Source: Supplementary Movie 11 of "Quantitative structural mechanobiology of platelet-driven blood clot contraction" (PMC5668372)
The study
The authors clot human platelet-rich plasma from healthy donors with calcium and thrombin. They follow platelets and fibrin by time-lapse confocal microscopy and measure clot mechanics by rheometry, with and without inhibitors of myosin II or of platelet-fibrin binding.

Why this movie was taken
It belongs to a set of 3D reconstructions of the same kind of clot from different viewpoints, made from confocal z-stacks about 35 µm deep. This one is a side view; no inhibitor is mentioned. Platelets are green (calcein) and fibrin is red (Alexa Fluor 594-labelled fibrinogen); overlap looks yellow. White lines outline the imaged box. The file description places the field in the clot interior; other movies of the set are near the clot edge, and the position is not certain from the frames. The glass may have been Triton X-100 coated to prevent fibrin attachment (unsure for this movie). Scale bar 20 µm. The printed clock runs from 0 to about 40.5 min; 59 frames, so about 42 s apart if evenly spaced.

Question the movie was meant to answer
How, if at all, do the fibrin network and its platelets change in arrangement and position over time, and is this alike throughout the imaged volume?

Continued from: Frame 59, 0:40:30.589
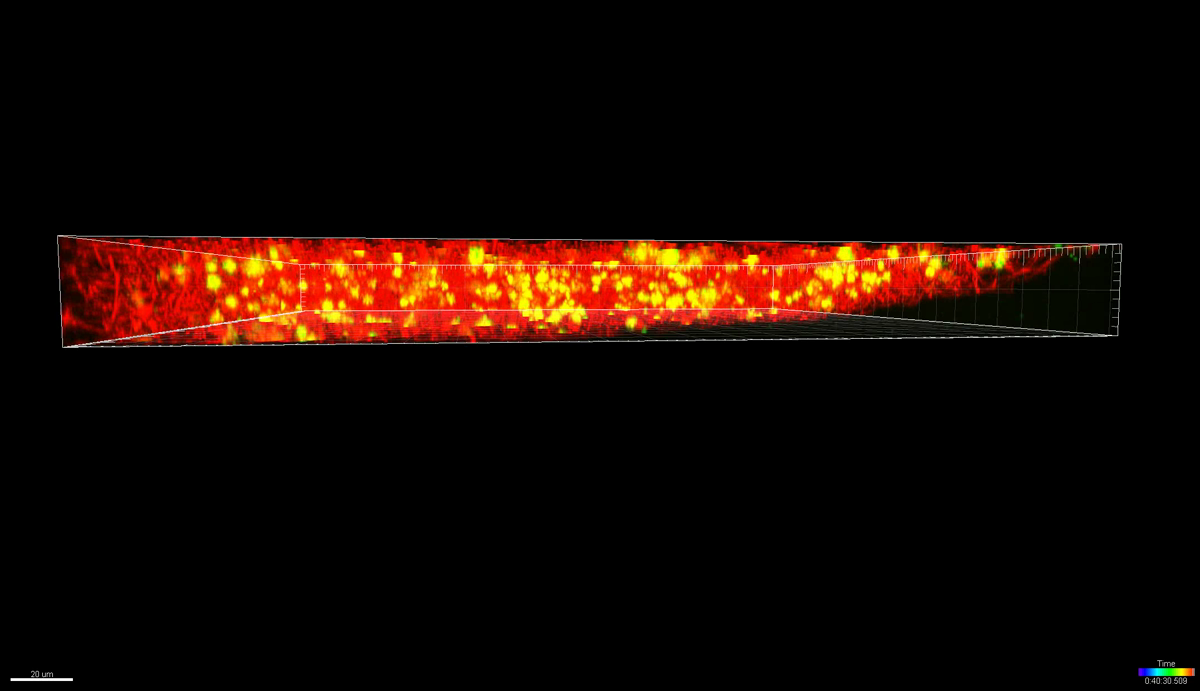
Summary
Activated platelets bind fibrin and, from other work, pull it inward with filopodia, actin and myosin II [PMC10449797]; the connected network adds these small pulls together. At 0 min fibrin spans the imaged volume as an open mesh with platelets throughout. Until about 10 min platelets and fibrin creep in one direction everywhere, by about 1 µm near the lower face and 3–3.5 µm near the upper face every four to five minutes, and upper layers sink toward lower ones, so the gel shears and compacts above a held side. Between about 12 and 15 min one near corner gives way: fibrin and platelets retract together by tens of micrometres and rise, leaving a free, undercut edge. Retraction slows to about 10 µm between 17 and 22 min. The later creep is greatest near the free corner and almost absent far from it, and nearly stops by 40 min, as if pull and network resistance were approaching balance. From about 24–25 min the free corner also sinks and its rim comes back into view, while middle and far clot rises briefly between 33 and 38 min. Calcein dims in the second half, so fainter platelets need not be lost ones.

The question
The movie answers this partly. Fibrin and platelets change position together, as a connected network, and the change is not alike throughout. Early motion depends on height (0–9:48); later motion depends on distance from the free corner (22:20–33:31: several micrometres near it, about 1 µm or less far away). The companion perspective view of the same volume (Supplementary Movie 10) shows that only one corner empties and that platelets stay spread through the rest, so the crowded middle and open ends seen here are mostly projection. A retreating edge is unexpected for a field described as interior; the clot may have torn or detached, or an outside edge arrived. It fits a contraction front moving inward from a boundary, as reported for such clots [PMC10449797]. One clot without an inhibitor cannot show that myosin II drives this.

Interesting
1. Slow creep turns abruptly into fast retraction after about 11–12 min. Contraction may load attachments until they fail. The change of pace is clear; the cause is uncertain. Faster imaging of a larger field including the glass, with adhesive versus non-adhesive coatings and blebbistatin, would separate detachment, fibre rupture and an arriving edge.

2. Before the release, platelets move farther sideways and sink more the higher they lie (4:11, 9:48). A network held below and pulled from the side would do this. The gradient is clear, and drift would not make it; where the hold lies is a guess. Deeper stacks with fiducial beads on the glass would locate it.

3. The free edge retracts farther near the lower face, leaving a sloping overhang (22:20), which later sinks while the middle and far clot rises by 1–2 µm (33:31–37 min). The clot may peel, then tilt or flex as the overhang settles. Opposite motions argue against focus drift alone, but the cause is open. Imaging the full thickness of the clot, with its outer edge and the glass, would test this.

